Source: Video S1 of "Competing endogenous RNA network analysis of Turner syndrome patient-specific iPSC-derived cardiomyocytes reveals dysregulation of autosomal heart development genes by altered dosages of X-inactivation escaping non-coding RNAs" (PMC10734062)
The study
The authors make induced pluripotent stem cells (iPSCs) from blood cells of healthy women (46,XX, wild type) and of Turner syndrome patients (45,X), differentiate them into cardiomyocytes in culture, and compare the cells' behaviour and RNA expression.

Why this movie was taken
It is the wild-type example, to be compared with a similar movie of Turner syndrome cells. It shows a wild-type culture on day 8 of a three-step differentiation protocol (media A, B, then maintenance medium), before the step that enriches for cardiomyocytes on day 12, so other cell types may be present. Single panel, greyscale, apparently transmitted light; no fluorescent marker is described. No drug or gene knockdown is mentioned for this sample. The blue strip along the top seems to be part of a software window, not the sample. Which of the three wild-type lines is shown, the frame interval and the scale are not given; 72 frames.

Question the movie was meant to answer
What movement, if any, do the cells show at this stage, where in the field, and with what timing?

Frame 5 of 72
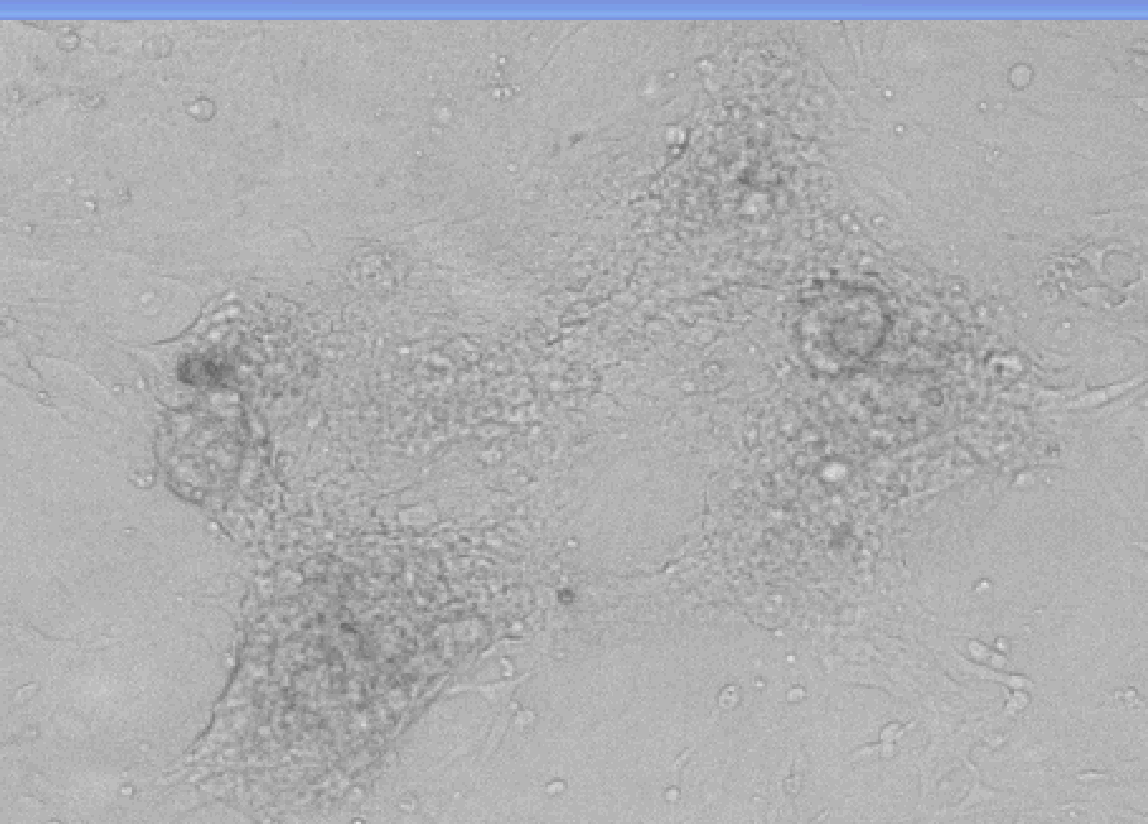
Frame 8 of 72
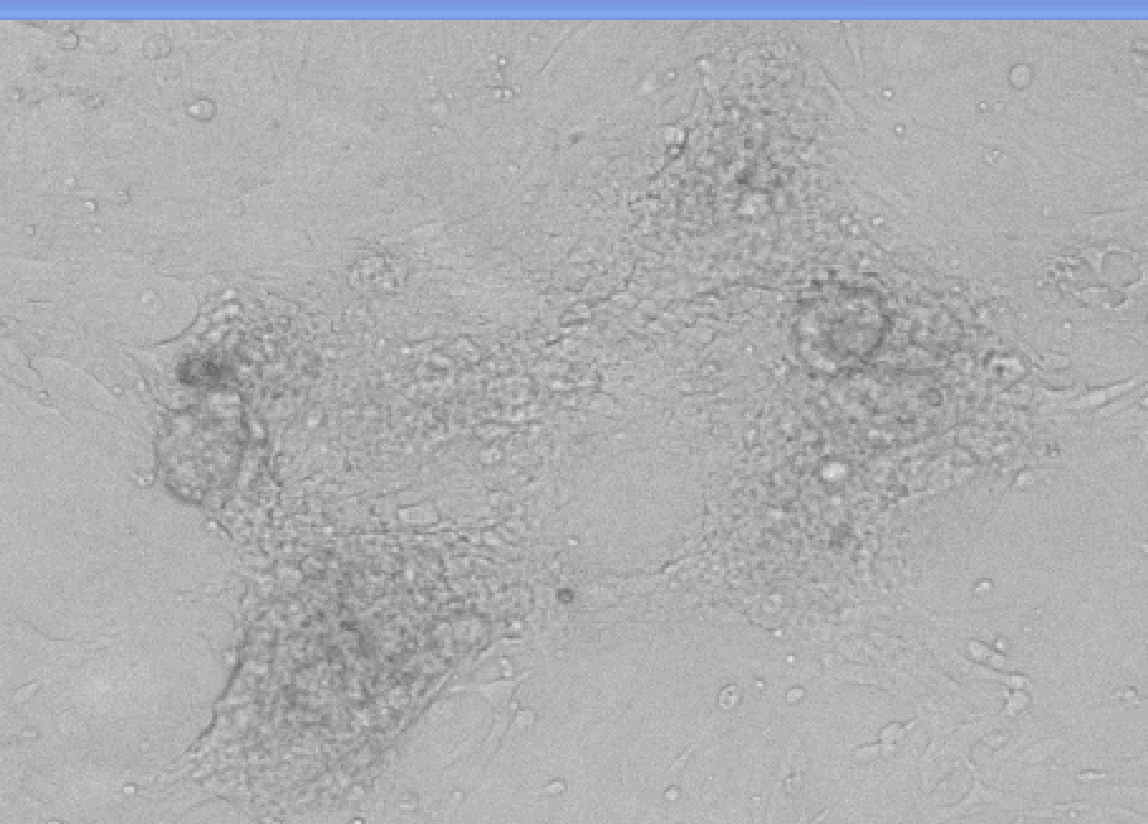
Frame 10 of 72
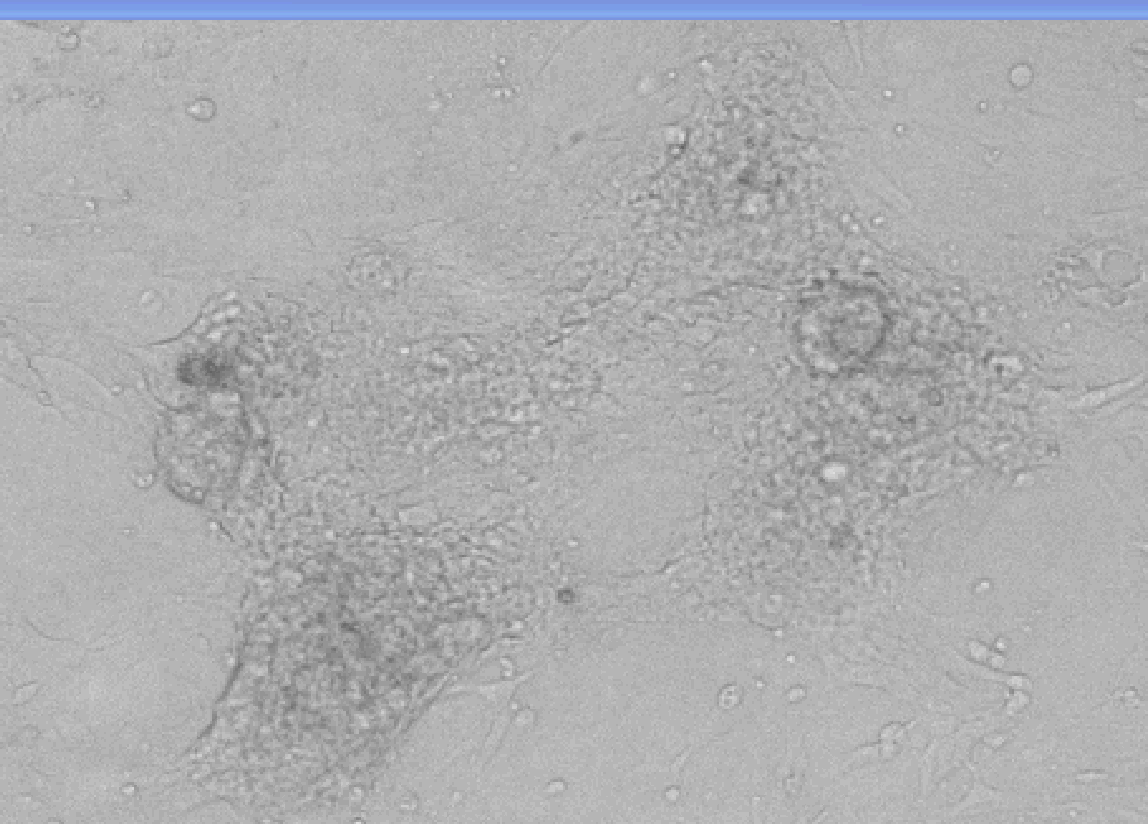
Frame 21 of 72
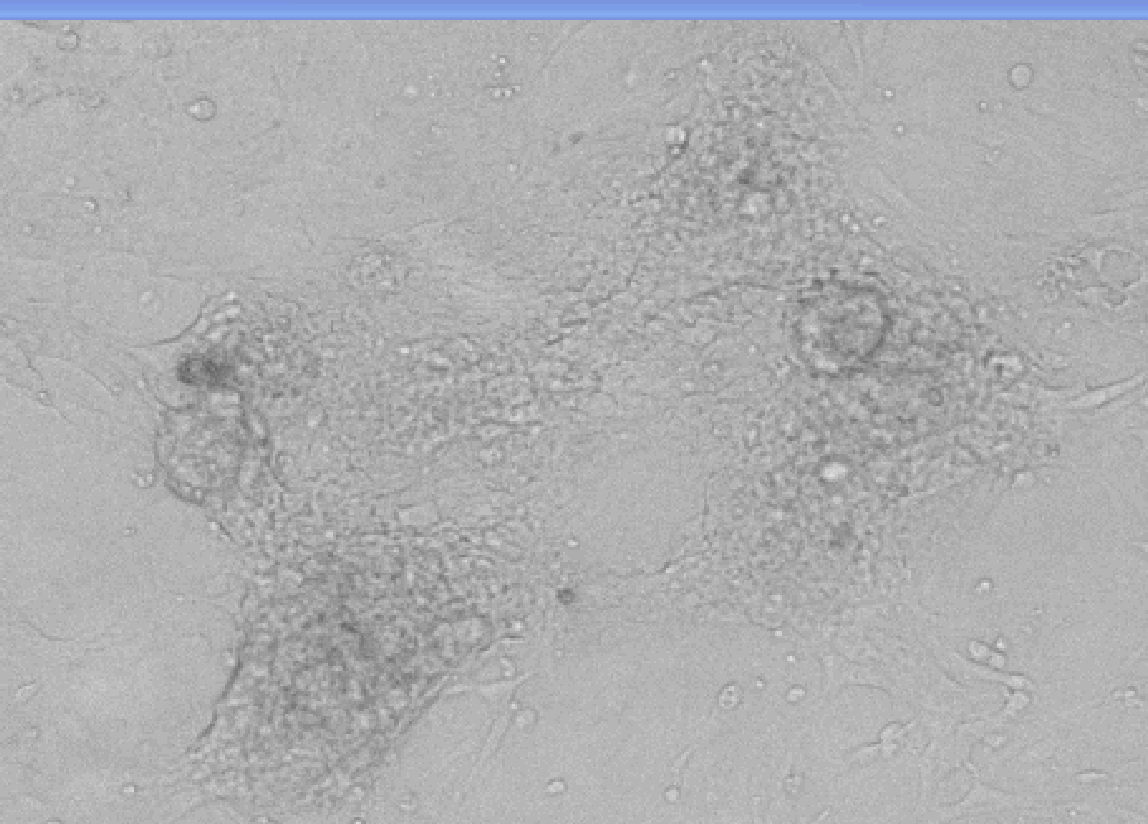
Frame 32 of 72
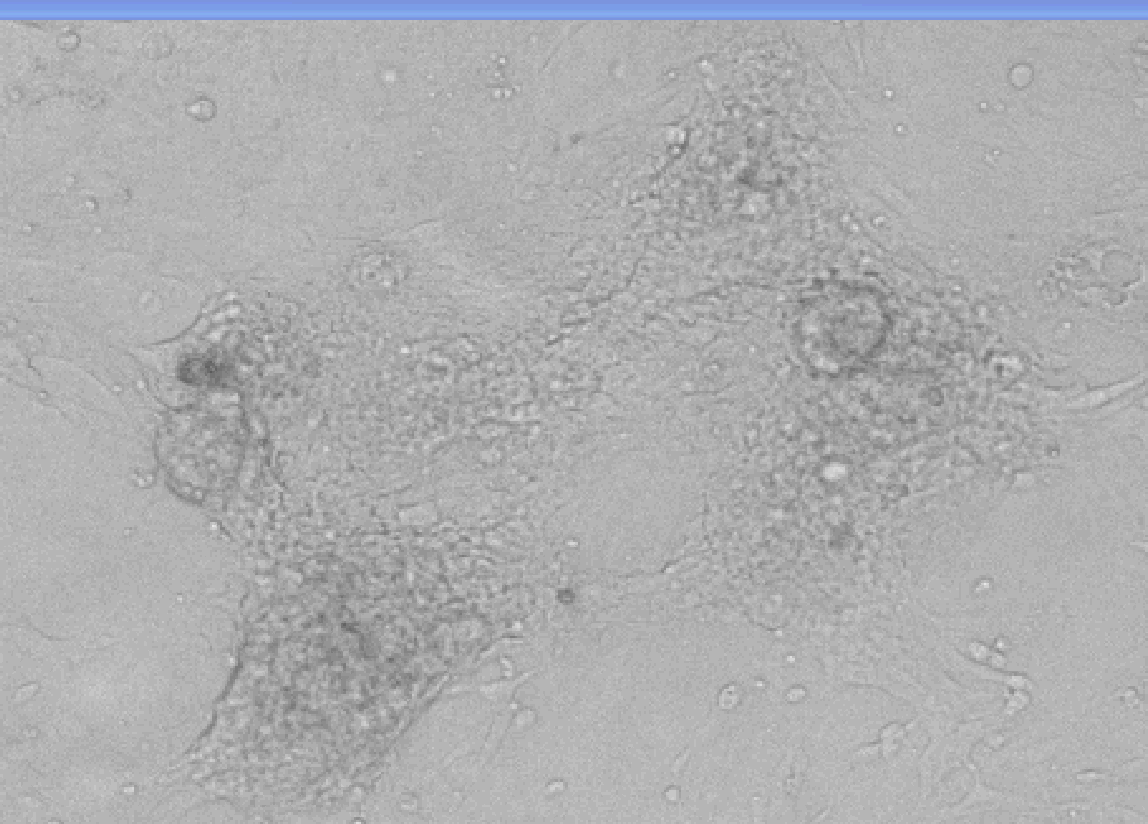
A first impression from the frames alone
A second, slower rhythm seems to pull on the network's corner and slip through its beat cycle. Seen in the frames (notes 2, 5-9): the corner is tugged outward at about frames 5, 15 (faint), 24, 43, 53, 62 and 70, while the network beats at about 7, 17, 26, 35, 44-45, 53, 61-62 and 69-70. The tug moves from about two frames before the beat to late in it. If one tug near frames 33-34 was missed or masked by the beat, the tugs recur about every 9-10 frames, slightly slower than the network's mean of about 9. Inference: contractile tissue at or beyond the field's edge keeps its own time and is mechanically tethered, with weak or no electrical coupling. A steady drift would suggest independence; lingering near a fixed lead and then slipping would suggest weak, intermittent entrainment. The first three tugs hold a lead of about two frames and the later ones drift, which hints at the second case, but one-frame resolution makes that tentative. Established knowledge: separate cardiomyocyte groups can be joined by non-cardiac cells and beat out of step.

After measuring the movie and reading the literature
A separate beat tugs the culture's lower-left corner
In one movie of young human heart muscle cells, a corner of the beating sheet is pulled outward about once per beat, first before the main beat and later during its end, as if a second, poorly connected group of heart cells lay nearby.

The direct tests of a second pacemaker (a wider field, calcium imaging, a longer and faster recording) could not be run. What follows concerns one corner of one movie with eight beats.

Day-8 wild-type cells form an irregular sheet of thick patches that contracts together. Six regions of it keep time with the right-hand patch to within 0.08-0.14 frame. The lower-left corner of the lower patch does not. It is pulled left and down by about 1-2 pixels at frames 5, 15, 24 and 43, while the rest of the network is still. A resting-frame search returns these four frames of 49 and no others. At frames 62 and 70 the corner is pulled outward in the late part of a beat, just after moving inward. After predicting the corner from the rest of the network, outward tugs remain near all eight beats; those at 34 and 53 appear only after this subtraction, and 34 is weak. The peak frames are the same in 15 of 16 versions of the model. The first reader's list of tugs is therefore right.

The tug moves from about two frames before the beat to about half a frame after it. A fixed lag with frame rounding does not produce that spread in 5,000 simulations with jitter of 0.5 frame; it can with 0.8 frame, well above the jitter measured between network regions. The best reading, inferred, is a second contractile group with its own timing that pulls on the patch. The source is not resolved and may lie within the field or beyond it.

Several measurements limit the claim. The tug covers only a third of a cycle. Without the two ambiguous tugs the trend has p=0.056. A steady clock misses the last tug by 1.6 frames, and the network itself speeds up. Drift and a single step fit equally well, and tug and network intervals are not detectably correlated, so intermittent entrainment is unsupported and a changed conduction delay remains possible.

Neither of the two movies in which an injected tug can be found reliably shows a repeated one; the other two are not sensitive enough. The paper uses this movie only for beat frequency and says electrophysiology was not done. Loss and recovery of synchrony between fibroblast-joined heart-cell networks is known, so this is a modest new example of a known kind. Practically, counting beats per cluster could overlook separate rhythms.

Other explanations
1. Fixed lag (early contraction or recoil of the same beat): 0.05. For: about one tug per beat; possible if jitter were 0.8 frame or more. Against: lag changes sign, no pre-beat tug in frames 59-60 or 66-68, measured network jitter <=0.14.
2. Same conducting tissue with changing delay or a leader switch: 0.17. For: a step fits the lags as well as drift; last tug interval 8 matches the network's 7.9. Against: interval correlation only 0.28; a lead of 0.2 cycle is long for direct conduction. Eight events cannot exclude it.
3. Artefact (stage drift, repeated or dropped frames, regression leakage): 0.03. For: coarse, unknown sampling; imperfect subtraction. Against: motion local, no identical frames, late tugs in raw tracks, peaks stable in 15 of 16 models.
4. Source inside the field, in the corner strands, rather than beyond it: not excluded, about even odds within the best explanation.

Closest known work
Nearest: PMC3123623 (opened at passages): two cardiomyocyte networks joined by a fibroblast beat independently before contact, synchronise, and sometimes lose and regain synchrony (asynchronous spells under 30 beats). Same: imperfectly coupled heart-cell groups. Differs: engineered, electrode-recorded network. Left as new: only one example in an unpatterned day-8 human iPSC culture, read from a mechanical tug.
PMC5797104 (opened at passages): theory of mechanically driven cardiomyocytes with entrainment, plateaus and phase slips; cites Nitsan et al. on mechanical synchronisation about 100 micrometres apart. Differs: imposed probe; entrainment takes minutes.
PMC4710702 (opened at passages): varying regional calcium synchrony in human iPSC cardiomyocyte clusters. Differs: calcium only.
PMC8178324 (not opened; abstract): how clustered mouse and human ES-derived cells reach a common interval.

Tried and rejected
Fixed-lag model: disfavoured unless jitter reaches about 0.8 frame. Locating the source by arrow convergence: the fit fell inside the arrows at (169, 774), so unresolved. K-means of tile traces: could not isolate even the known tug, so its negative result was not used. Bead at (55, 818) and oval at (25, 695): no motion above noise, so tugging of strands further toward the left edge is not shown. Interval correlation as evidence for entrainment: none found.

